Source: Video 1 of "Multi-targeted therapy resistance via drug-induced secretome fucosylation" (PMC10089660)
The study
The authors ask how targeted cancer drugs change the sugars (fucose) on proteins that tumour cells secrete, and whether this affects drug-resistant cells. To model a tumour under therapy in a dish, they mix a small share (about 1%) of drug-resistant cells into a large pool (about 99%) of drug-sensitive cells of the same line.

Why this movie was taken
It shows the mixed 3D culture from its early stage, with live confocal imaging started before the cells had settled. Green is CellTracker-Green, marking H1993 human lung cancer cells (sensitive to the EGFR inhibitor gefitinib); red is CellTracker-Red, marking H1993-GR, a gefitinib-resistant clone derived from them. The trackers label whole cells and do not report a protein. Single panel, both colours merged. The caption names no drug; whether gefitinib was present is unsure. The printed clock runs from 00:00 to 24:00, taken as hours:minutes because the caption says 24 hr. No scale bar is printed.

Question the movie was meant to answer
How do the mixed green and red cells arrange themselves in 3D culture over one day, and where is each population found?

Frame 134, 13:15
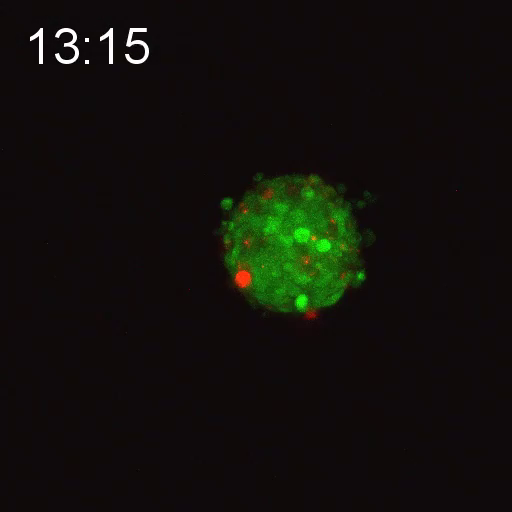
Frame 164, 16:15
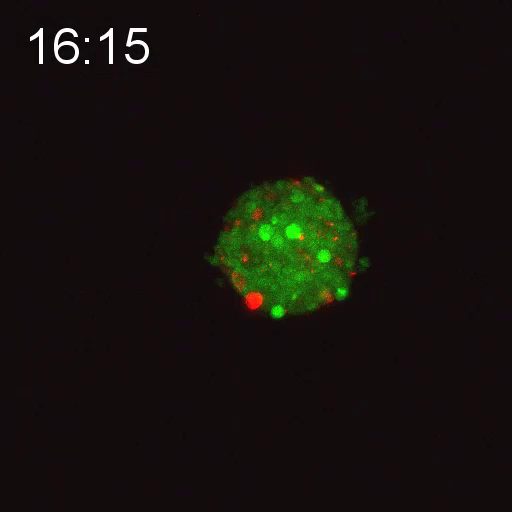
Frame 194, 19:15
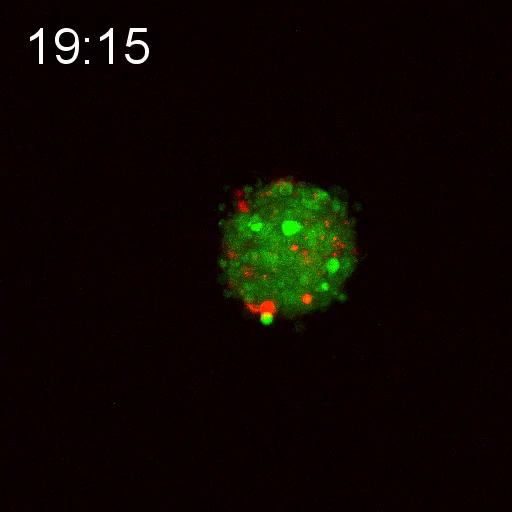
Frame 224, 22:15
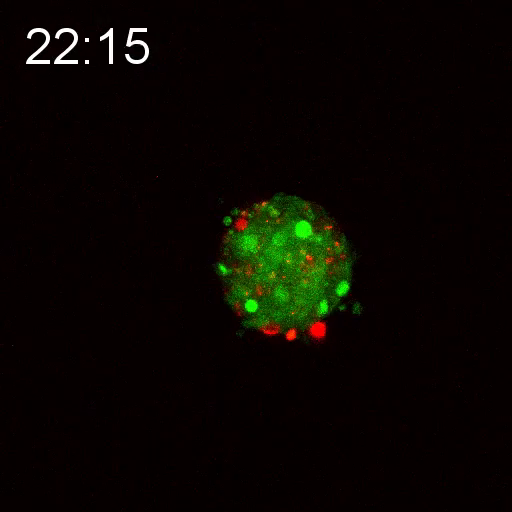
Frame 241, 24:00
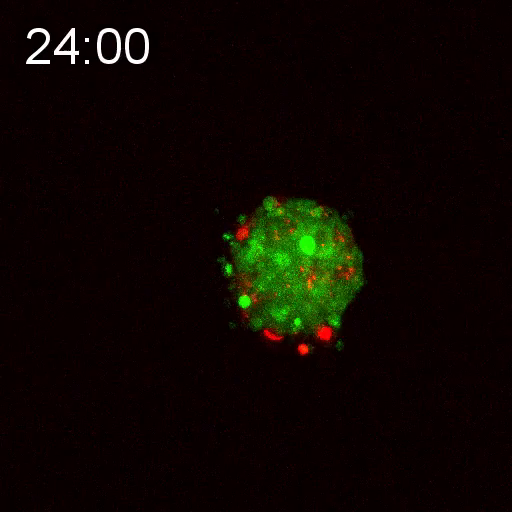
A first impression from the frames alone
Three H1993-GR cells from separate rim positions gather in one arc and bulge past the sensitive-cell edge. Seen: around 13:15-16:15 the large cell and its faint neighbour lie at the lower left, and the smaller cell is far along the lower rim. From about 20:45 the large cell bulges outward. From 21:15-22:15 all three lie close together on one arc at or beyond the edge, and they remain peripheral to 24:00. Established: populations with weaker cohesion, or with stronger binding to their own kind, can move to an aggregate surface and cluster there. Inference: a roughly 1% minority meeting at one surface site could be slow sorting at single-cell scale, with like-like contact following surface exposure. Against this: very few cells, possible tilting in depth, and a gap between two of them at the end.

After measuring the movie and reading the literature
Three resistant cells meet briefly, then separate
Three drug-resistant cells end up along one stretch of a tumour-cell ball's edge, but none of the three pairs stays in contact and two cells swap order, so this single case does not show like cells sorting together.

In the end, 0 of 3 pairs of red cells are in contact. That is the main reason not to read this movie as resistant cells sorting to their own kind. The tests that would settle it, volume imaging, a dye swap and labelled sensitive cells at 1%, do not exist in the supplied data.

The first reader's end state is there. From about frame 214 a large, a small and a strip-shaped H1993-GR cell share one lower arc at or just past the green edge. The small cell does come nearer: 58 to 18 pixels from the large one, and 58 to 12-15 from the strip. Summed distance falls from about 130 to 96 pixels, then rises to 114.

But the one pair that began together, large cell and strip, parts from 14-20 to 53 pixels. The large cell passes across the small one, reversing their order between frames 214 and 221. The small cell meets the strip at 229-234 and leaves it by 236. It also more than doubles in brightness in one step while reference spots rise at most about a fifth, suggesting a change of depth. The large cell had been on the rim at about 5-6 h, so its exposure is not new.

The ball is moving too. Between 214 and 224, 8 of 8 landmarks outside the trio turn in the same sense as the large cell and strip. Against my reading, between 201 and 214 they do not turn together while the large cell advances 21 degrees, and a rigid rotation fits the three red cells worse (11.5-14.5 pixels) than left-out landmarks (3.8-9.5). So the large cell moved over the body, by slipping or by crawling; the movie cannot say which. Two green cells also sit at 1.0-1.13 radii, so an outlying position is not special to red.

In 2 of 2 other movies, both drug-treated, red cells are no closer together than random angles give (power untested). Red objects do tend to lie near the rim from time 0: about 5 of 8 and 11 of 17, against 12 of 28 and 32 of 99 green. That is a separate hint, untested for significance.

The paper shows this spheroid in Figure 2B without discussing position in the text I read. Controlled surface sorting of resistant subclones is already published in pancreatic spheroids (PMC9135276). The shared arc is seen; the cause is untested; sorting is not supported.

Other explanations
1. Like-like sorting or adhesion (about 7%). For: the three end on one arc; L-M and M-S do approach; summed distance falls 130 to 96 px. Against: it rises again to 114; 0 of 3 pairs last; the one initial pair separates; no clustering in Videos 2-3.
2. Active crawling of L (and S) over the surface, not directed at like cells (about 30%). For: L moves -21 deg in 201-214 while U, G3, g4, G5 move +7 to -4. Against: G2 moves -20 over the same frames; depth unknown.
3. Surface preference of resistant cells without clustering (about 35%, can coexist). For: at time 0 about 5 of 8 red objects (Video 2) and 11 of 17 (Video 3) lie beyond 0.8 R, against about 12 of 28 and 32 of 99 bright green (fractions). A surface shell would project to 60%. Against: small counts, not tested for significance, possible dye and brightness bias; the main movie does not separate red (38-73%) from green (33-57%).
4. Extrusion or weak attachment of rounded cells of either colour (about 30%, can coexist). For: 2 bright green cells also reach 1.0-1.13 R in frames 166-196; M reaches 1.21 R. Against: no viability marker.
5. Display or focus artefact creating the cells (under 5%): they persist over many time points.

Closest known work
PMC9135276 (opened): gemcitabine-resistant BxPC3 subclones, CellTracker-labelled, sort to the outer layer of mixed spheroids within 24 h, with mono-culture controls and 20 spheroids per condition. Same: isogenic resistant minority, same dyes, time-lapse, rim position. Differs: pancreas, gemcitabine, 25% minority, quantified. What would be left as new: only the cell line and the 1% share, neither established here.
PMC9076321 (opened): EGFRi-resistant mesenchymal HCC827 cells lie inside and parental cells at the edge, with fibroblasts; opposite polarity.
PMC2010499 (opened): resistant V79 cells attach outside because they are added later.
PMC9343607 (abstract only): isogenic 4T1 and 67NR cells sort in spheroids.

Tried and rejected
Automatic blob linking: labels fell off the cells, discarded; tracks rebuilt from region centroids and a watershed, linked by eye. Rim statistics after about 24:30 in Videos 2-3 are segmentation failures as green fades and are not used. A pure rigid-rotation account was tested and failed. My first statement that L-S was 25-27 px from frame 164 to 204 was wrong; the measured values are 14-20 px at 169-194 and 26 at 204.

